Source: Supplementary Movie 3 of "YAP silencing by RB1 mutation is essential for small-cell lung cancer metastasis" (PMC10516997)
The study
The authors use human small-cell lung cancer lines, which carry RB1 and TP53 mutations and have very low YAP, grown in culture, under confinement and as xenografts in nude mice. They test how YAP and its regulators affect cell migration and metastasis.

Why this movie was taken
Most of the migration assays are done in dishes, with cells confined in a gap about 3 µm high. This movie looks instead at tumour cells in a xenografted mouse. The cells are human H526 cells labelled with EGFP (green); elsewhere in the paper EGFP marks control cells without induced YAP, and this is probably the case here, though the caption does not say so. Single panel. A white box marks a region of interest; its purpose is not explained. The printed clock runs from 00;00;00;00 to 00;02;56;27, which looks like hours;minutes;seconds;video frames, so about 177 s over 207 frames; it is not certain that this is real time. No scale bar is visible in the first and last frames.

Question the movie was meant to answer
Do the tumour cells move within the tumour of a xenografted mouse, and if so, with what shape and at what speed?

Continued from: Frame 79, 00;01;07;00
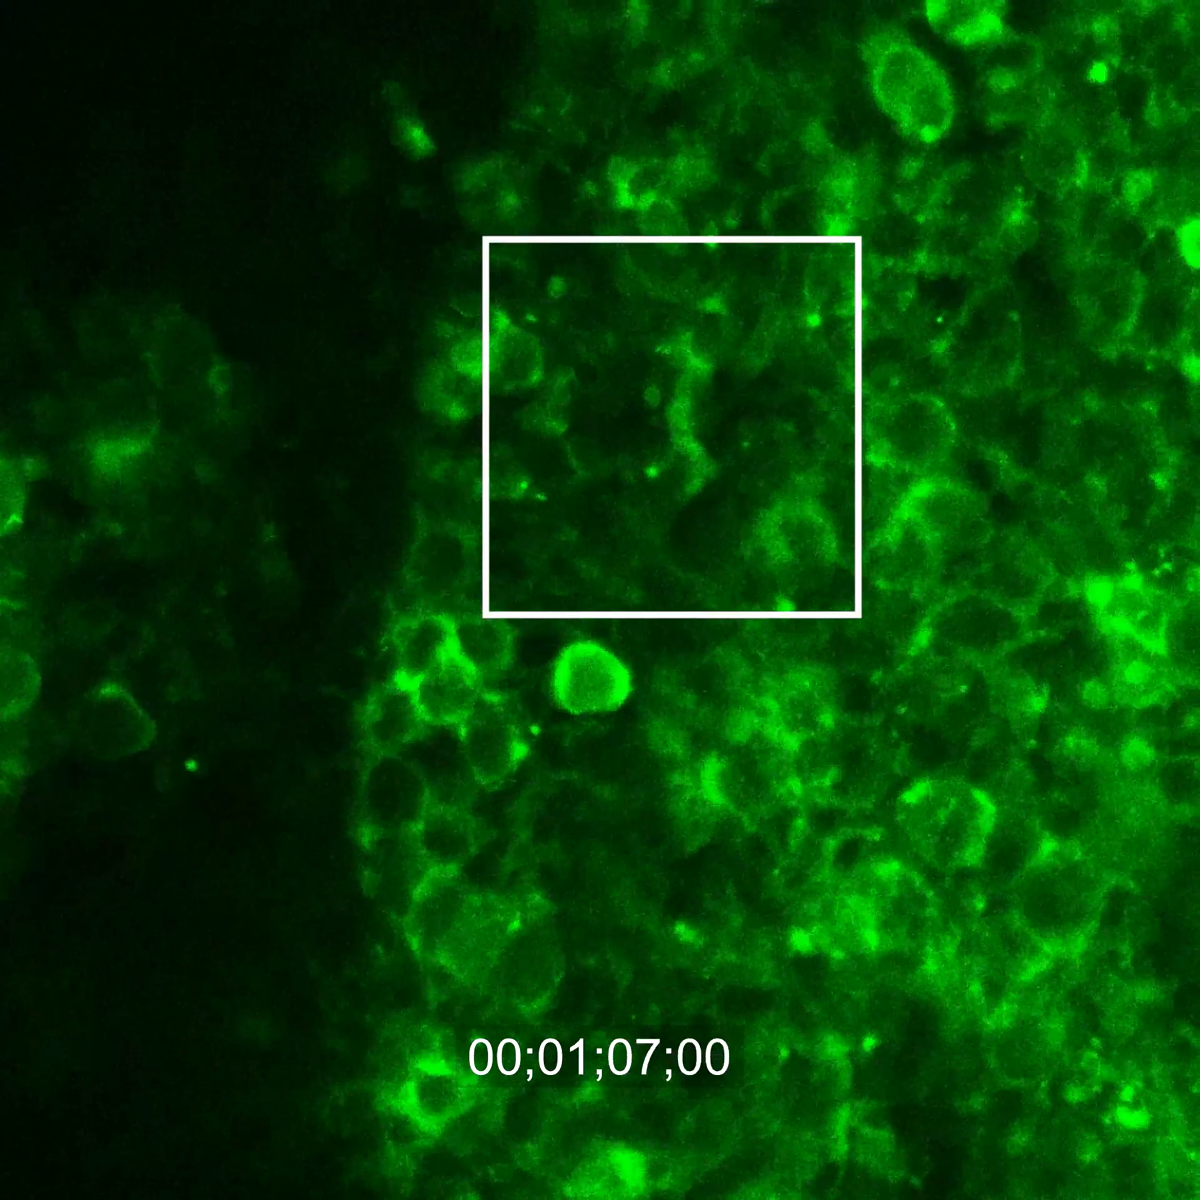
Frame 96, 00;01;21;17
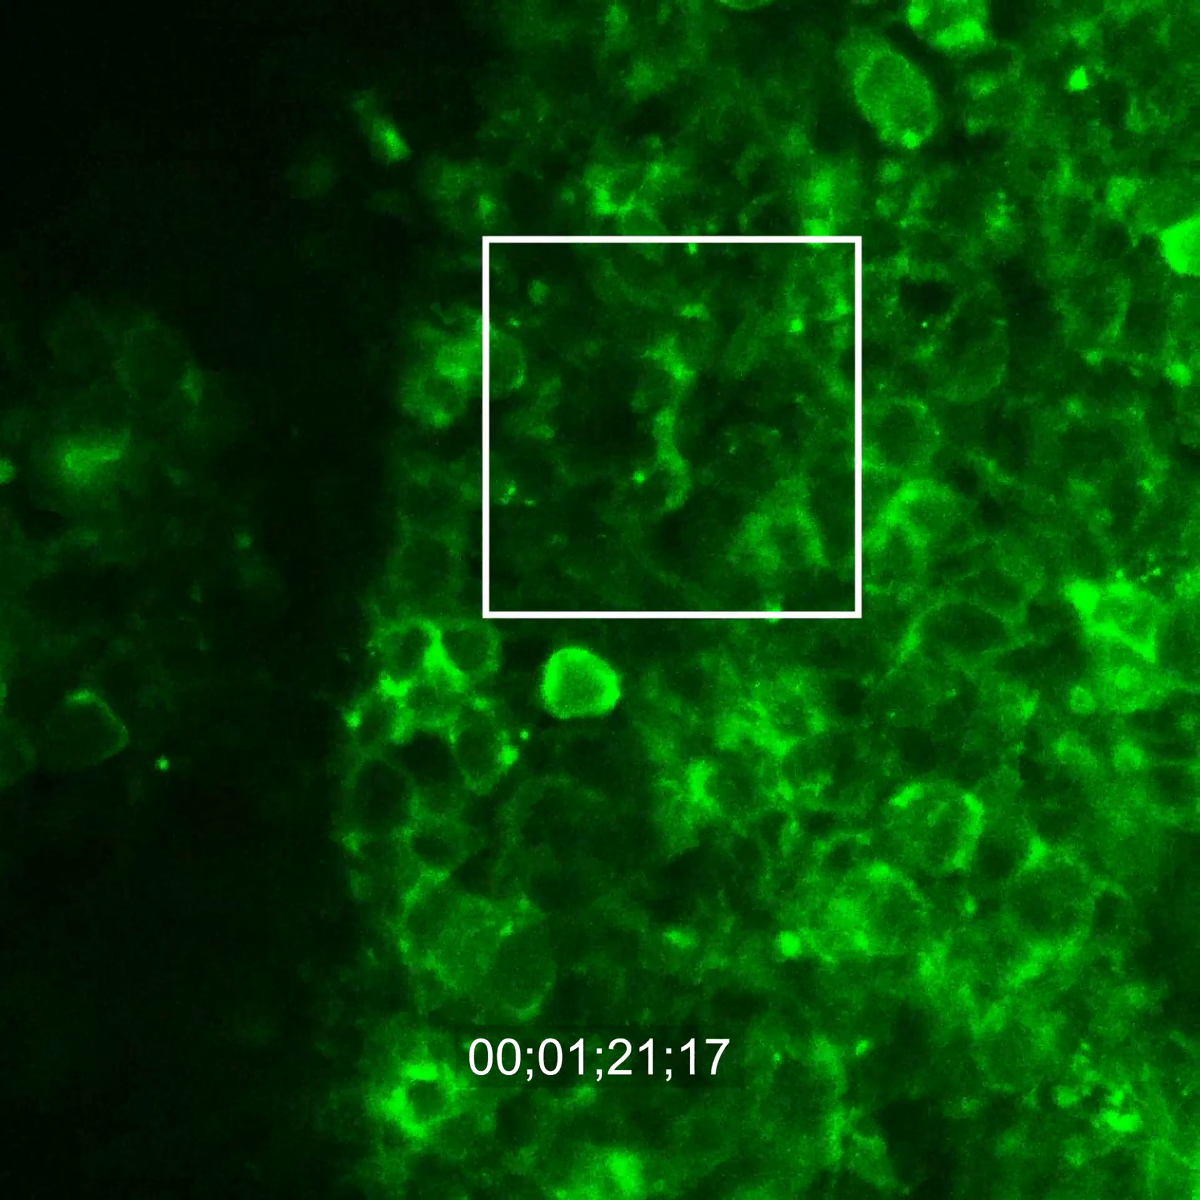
The strand in the boxed region is thinning at its waist while its foot fills and begins to curl. Its even column has become a broad upper mass and a lower knot that runs into the foot. Cytoplasm may be gathering on either side of a constriction, as when a soft cell squeezes through a tight gap, but a bent process partly leaving the focal plane would look the same. EGFP in the foot rises by about two fifths while the waist loses about a fifth and the upper mass keeps its signal, which fits a modest shift of cytoplasm from waist to foot. Relative to the nearby punctum, the foot advances about a tenth of a round-cell diameter downward, or a fifth along its curved path, in 15 s. The upper mass hardly moves, so no body translocation is established.

The tissue again slides one way, toward the dark space, now including the lower margin. Cells across the dark space move farther, widening it slightly, so local deformation adds to the shared drift. The bright round cell stays with its neighbours and looks unchanged.

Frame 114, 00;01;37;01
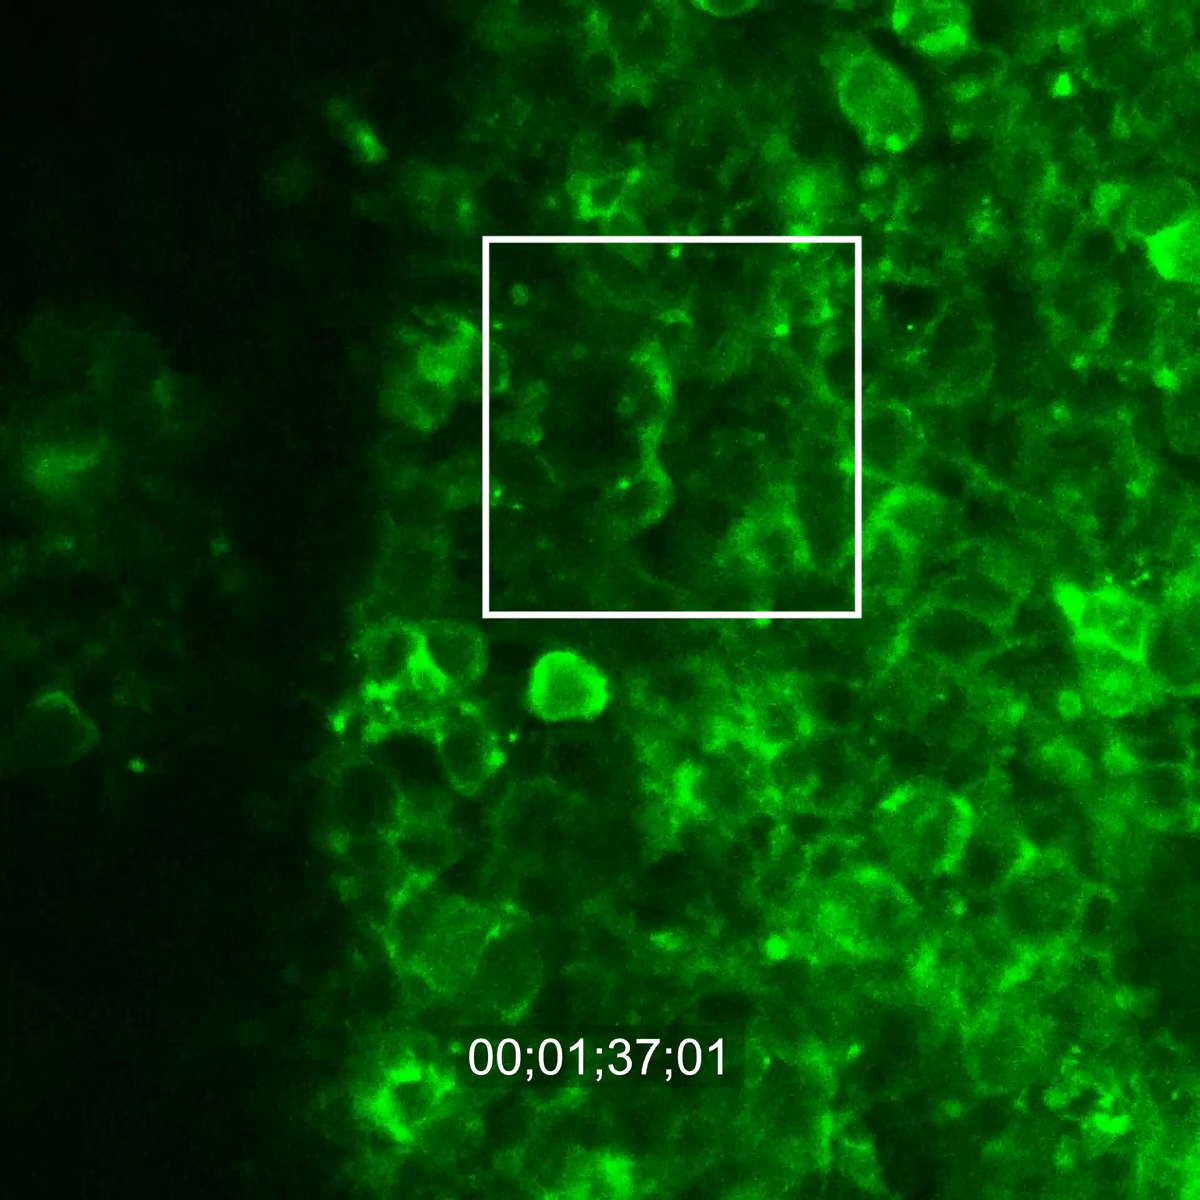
The strand in the boxed region is bending more than it is moving through the tumour. Its upper mass narrows into a curved column, and the foot curls into a hook toward the neighbouring punctum. Relative to that punctum, the foot advances gradually by about a fifth of a round-cell diameter in 15 s, while the upper end stays put. This slight elongation would be under 10 µm/min with the earlier assumptions, plausible for a protrusion but not yet migration of a whole cell.

The strand's two arcs border dark, rounded spaces, so its cytoplasm may be moulding around adjacent cells or filling a narrow gap between them. These curves could also be rims of ring-shaped cells entering focus, so my reading of the thin waist as a squeezed cell body remains uncertain.

The surrounding tumour keeps drifting, and cells across the dark space again travel farther, widening it slightly. The bright round cell moves with its neighbours and stays compact, without a clear bleb or leading front.

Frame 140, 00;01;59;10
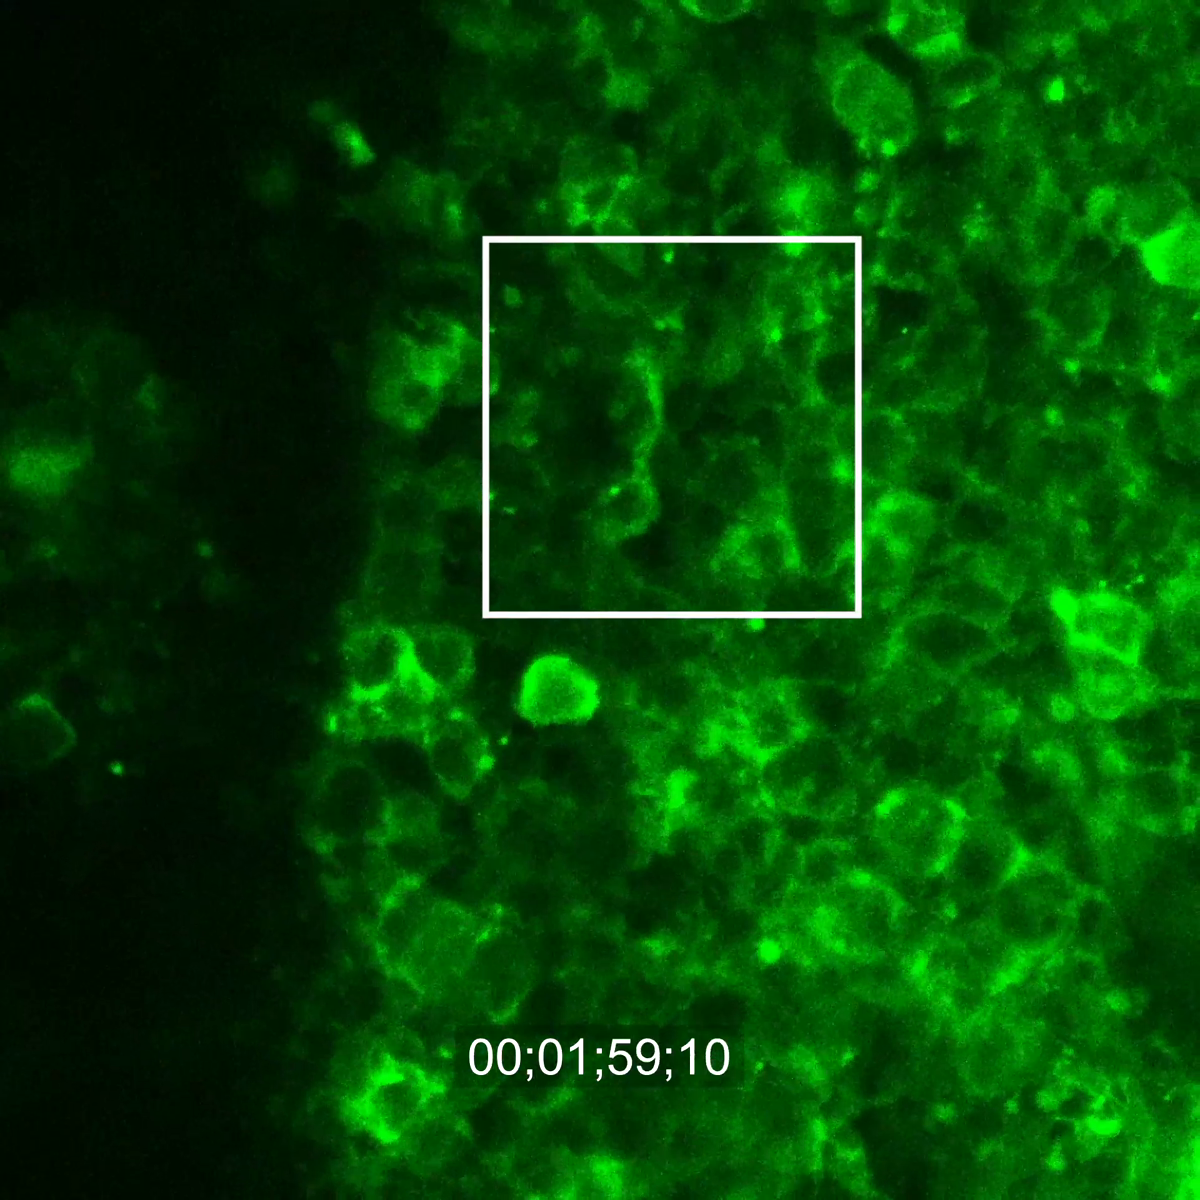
The strand in the boxed region curls its foot into a loop around a darker centre, beneath the neighbouring punctum. The foot follows this curve for about a third of a round-cell diameter, at roughly 8 µm/min with the earlier assumptions, but its lowest edge descends by less than a tenth and stops by about 108 s. The upper mass slims into a narrow, brighter column without losing total EGFP, so the foot is not clearly being filled from it. The upper end does not follow, so this is still protrusion rather than migration of a whole cell.

The far side of the loop brightens in place before the advancing limb reaches it, and the two join at about 115 s. A foot wrapping around a neighbouring dark body could meet such a rim. The whole loop could also be the rim of a separate cell gradually entering focus.

Drift grows from the deep tumour toward the margin and is greatest across the dark space, which widens slightly further, consistent with tissue stretching or relaxing. The bright round cell follows this passively, slightly angular but without a bleb or leading front.

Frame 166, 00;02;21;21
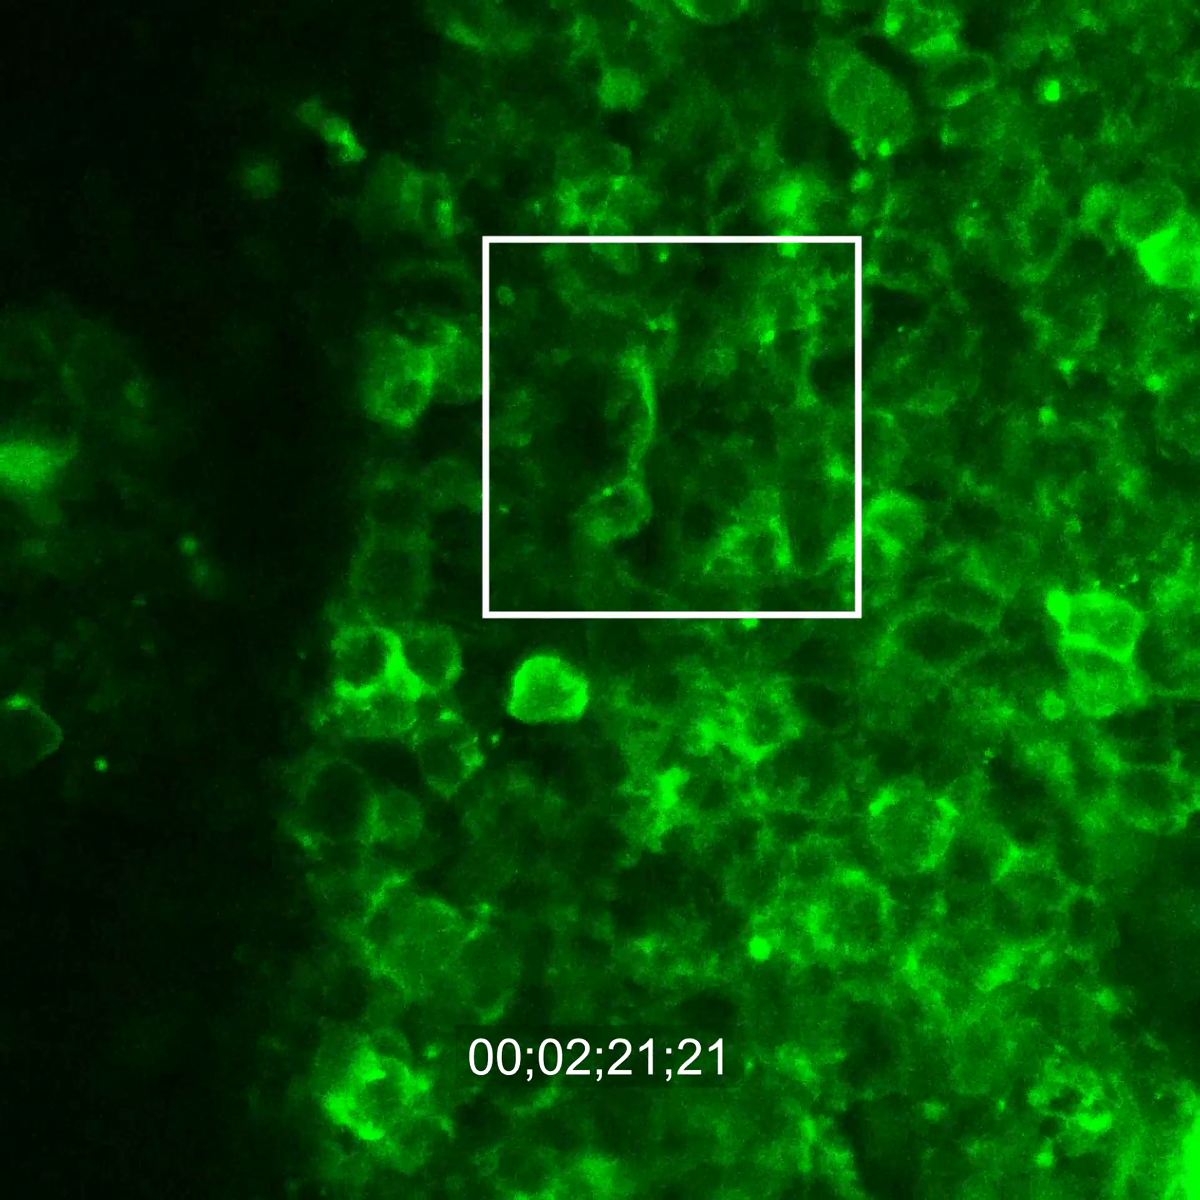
The strand in the boxed region has stopped advancing. Once the drift of the neighbouring punctum is subtracted, its foot does not descend measurably in 22 s. The upper end stays anchored and the column thins only slightly, so cytoplasm is no longer clearly flowing downward.

The foot is now a lopsided loop, nearly as wide as a margin-lining ring cell, and its side away from the column brightens by about a quarter in place while the centre stays darker. It could be a cell body trailing a thin process, or a separate cell touching the strand; the persistent loop makes a simple growing tip less likely. A pale ring also sharpens at the margin nearby, so some of this change probably reflects depth.

The gradient in drift persists: deep cells barely move, while margin cells now travel nearly as far as those across the dark space, so the space hardly widens. The bright round cell becomes a little more angular but is carried with its neighbours, without a bleb or leading front.

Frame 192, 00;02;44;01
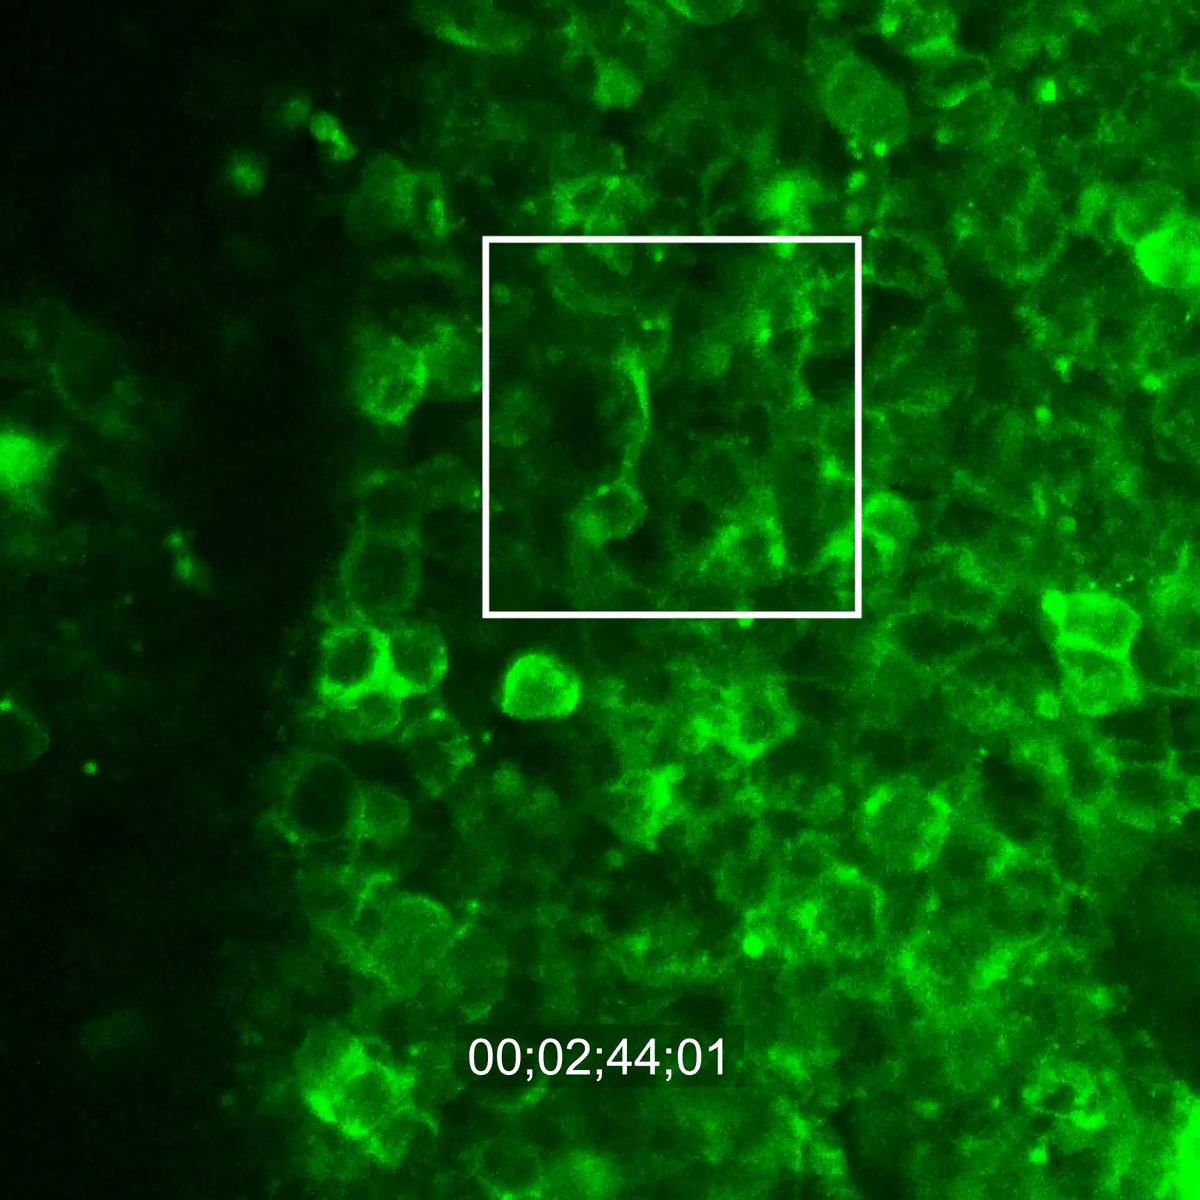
The strand in the boxed region has effectively stalled: after subtracting the drift of neighbouring puncta, neither its foot nor its upper end advances measurably in 22 s. The foot keeps its looped shape and darker centre while the column stays thin and continuous. The side of the loop away from the column still brightens slowly, but with no front moving along the column this is more probably a change of depth than cytoplasm pouring in. If this is one H526 cell, protrusion has paused without the rear following; a cell body on a thin process, or a separate cell touching the strand, remains equally possible. Whole-cell migration is still not shown.

The margin-lining cells move up to about a fifth of a round-cell diameter, at least as far as cells across the dark space, while deep cells move less than a tenth. The space has therefore stopped widening, and the stretching is now within the tumour edge. Margin rings sharpen and the oval cell blurs, so depth is still changing unevenly. The bright round cell's outline shrinks slightly and its rim dims a little, probably because it is sectioned farther from its equator, and it still drifts passively without a bleb.

